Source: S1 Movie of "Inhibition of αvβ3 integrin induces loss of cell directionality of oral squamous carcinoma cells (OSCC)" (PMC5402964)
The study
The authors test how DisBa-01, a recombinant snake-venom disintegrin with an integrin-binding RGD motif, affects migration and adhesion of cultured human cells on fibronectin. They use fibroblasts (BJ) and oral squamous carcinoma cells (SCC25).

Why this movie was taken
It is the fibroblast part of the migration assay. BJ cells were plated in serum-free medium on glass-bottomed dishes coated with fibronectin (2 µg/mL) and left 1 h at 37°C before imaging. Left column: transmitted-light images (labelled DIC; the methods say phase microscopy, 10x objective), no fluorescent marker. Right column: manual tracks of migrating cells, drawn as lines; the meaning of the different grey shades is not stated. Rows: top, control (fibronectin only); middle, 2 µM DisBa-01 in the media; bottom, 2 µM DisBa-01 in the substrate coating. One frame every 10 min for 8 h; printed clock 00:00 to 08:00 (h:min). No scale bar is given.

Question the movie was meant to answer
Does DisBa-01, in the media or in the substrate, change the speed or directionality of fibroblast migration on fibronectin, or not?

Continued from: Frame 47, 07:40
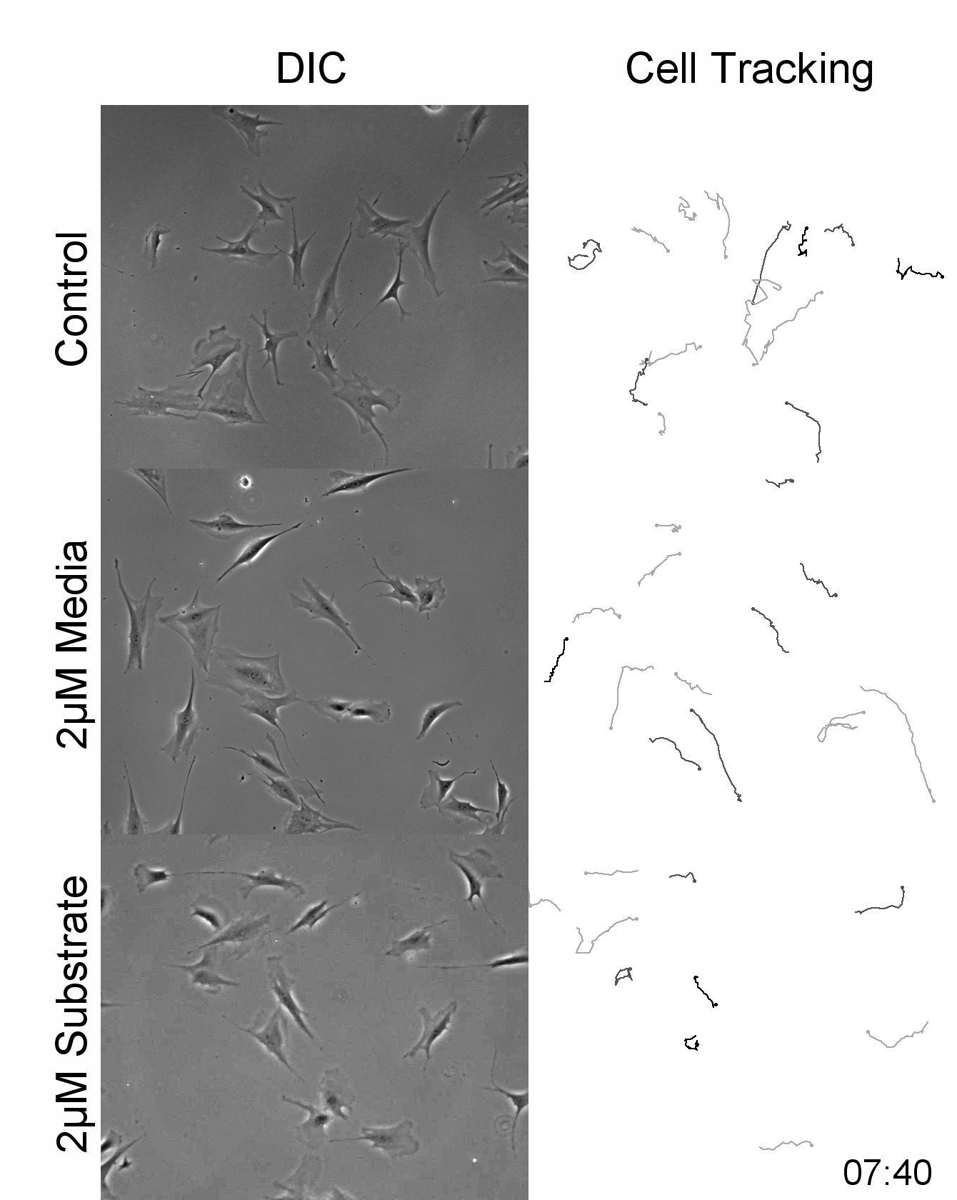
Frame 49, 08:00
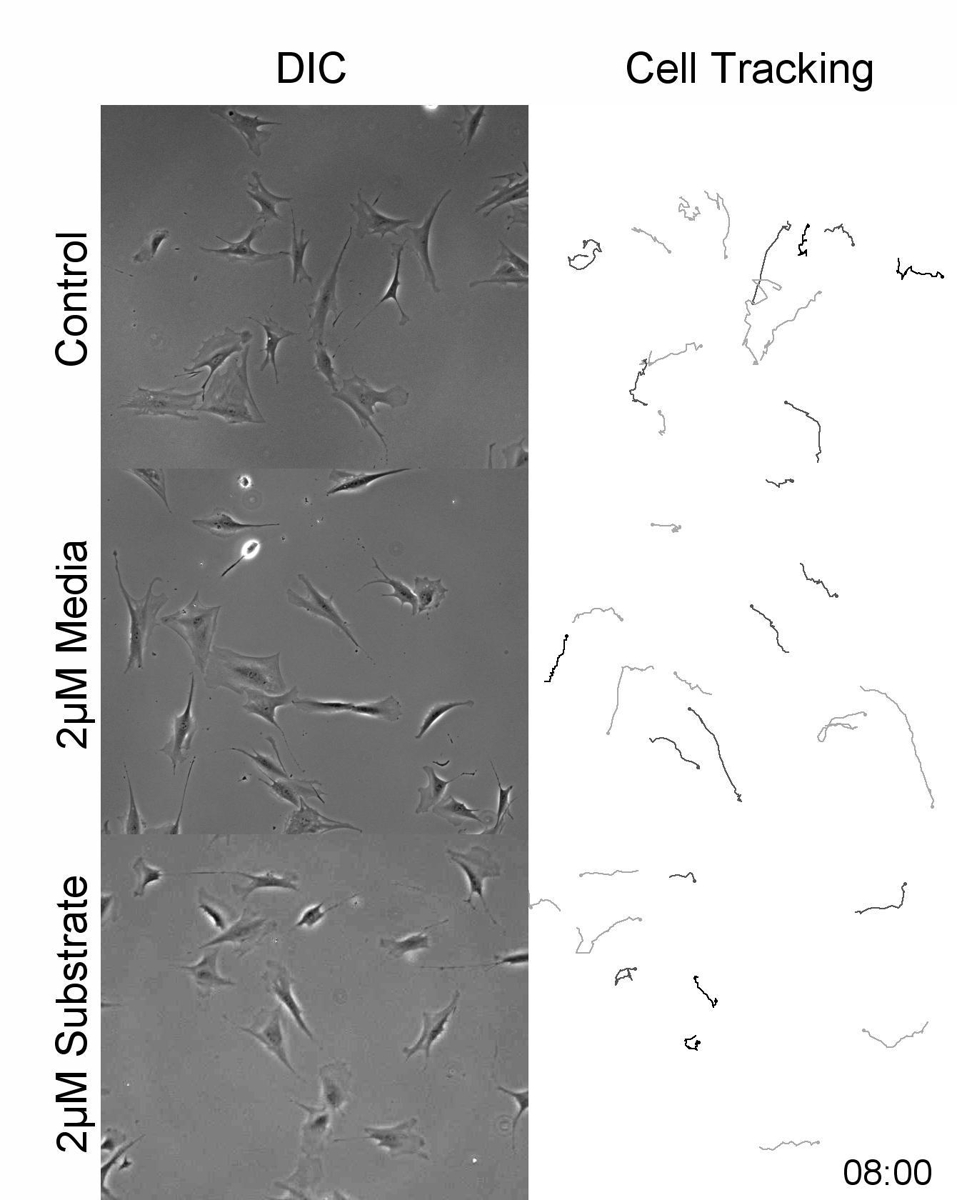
Fibroblasts in two conditions give up most of their adhesion, probably entering mitosis. In the DisBa-01 medium, a long spindle that had been edging forward as its tail drew in collapses into a bright, rounded body by 07:50 and is nearly spherical by 08:00. One process stays anchored along its old long axis, probably as a retraction fibre. Its track disappears at 08:00, so rounding probably removes cells from the tracks, as leaving the field does. In the control, a spread cell at the field's edge that had already been thickening also becomes a bright, rounded body by 07:50, so such rounding is not confined to exposed cells. The movie ends before either cleaves, so detachment or death remains possible.

The sisters born near 07:20 in the medium now stretch into slender spindles, still end to end, with the outer tip of one reaching a neighbour. On the coating, a small spindle draws into a brighter, more compact body, but its fate is unknown.

Across eight hours, neither form of DisBa-01 abolishes crawling, spreading or division. Cells in each row vary so much, with tracks being lost, that modest differences in speed or directionality need measurement.

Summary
BJ fibroblasts crawl by pushing out actin-rich edges, gripping fibronectin through integrins (not visible here) and contracting to free the rear. At 00:00 most had attached in every row, and several cells in the DisBa-01 medium were rounder and broader than the angular controls. Over the first hour they elongated and many-pointed outlines resolved into fronts and tails, so displacement lagged behind shape polarity. By 02:00 tracks had lengthened in all rows, with large differences between neighbours: some cells held one front, while others turned, looped or stalled, and tail recoil often gave little travel.

Cells exposed to DisBa-01 also divided, near 01:40, 03:10, 05:30 and 07:20 on the coating and near 02:40, 03:40–04:00 and 07:20 in the medium. Most rounded up, several kept thin anchors, and the one at 03:10 split while still angular. Daughters flattened within about 10–30 minutes before some crawled apart. One coating cell instead parted into two lobes from about 05:30 and was a single body again by 07:20. By 08:00 a cell in the medium and one at the control's edge had rounded up, their fates unknown.

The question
The movie answers this partly. It rules out a complete block: fibroblasts crawl with either form of DisBa-01, and several hold a direction. For separable tracks followed from 00:00 to 04:50 (13 control, 12 medium, 5 coating), median net displacement relative to control was about 1.3 in the medium and 1.2 on the coating, with wide overlap; median path length was about 0.8 and 0.7 of control, again overlapping. Straightness (net divided by path) had medians of 0.69 in control, 0.87 in the medium and 0.86 on the coating. So in this field dissolved DisBa-01 brings no visible loss of speed or directionality; its tracks are, if anything, straighter (uncorrected p about 0.02). Coating tracks barely moved for 30 minutes but were comparable in net displacement by 04:50, so a slow start there is a hint only. These figures come from drawn lines, leave out a fast control cell that left the field and a control track that merged with another, and treat cells of one field as independent. Replicates are needed. In other fibroblasts, blocking αvβ3 or α5β1 lowered persistence on fibronectin [PMC4796868], so receptor use in BJ cells matters here.

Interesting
1. The seven completed divisions I saw were all in DisBa-01 rows; the control shows only one late rounding cell at its edge. DisBa-01 might alter cell-cycle timing, but density, chance and plating differences are equally plausible. Confidence is low. Test with many fields, EdU and phospho-histone H3.

2. Retraction fibres may pass a polarity cue to daughters, as known in other cells [PMC7614879], but the evidence here is mixed. Sisters spread along the mother's anchored processes at 04:00 in the medium and at 05:30–06:30 on the coating. The pair at 07:20 in the medium spread in line although the visible processes had been drawn in, and the pair at 07:20 on the coating separated steeply across the anchor line. Confidence is moderate for the alignment in some cells, low for the cause. Test by laser-cutting fibres, or with micropatterns that separate adhesion from cell shape, while imaging integrins.

3. Several cells in the DisBa-01 medium started rounder, and one compact body spread only by about 02:00. Dissolved DisBa-01 may delay spreading until other receptors or secreted fibronectin compensate. Confidence is low to moderate, because plating differences could explain it. Test by imaging from plating across doses, with an RGD-mutant control, integrin-specific blockers and fibronectin knockdown.

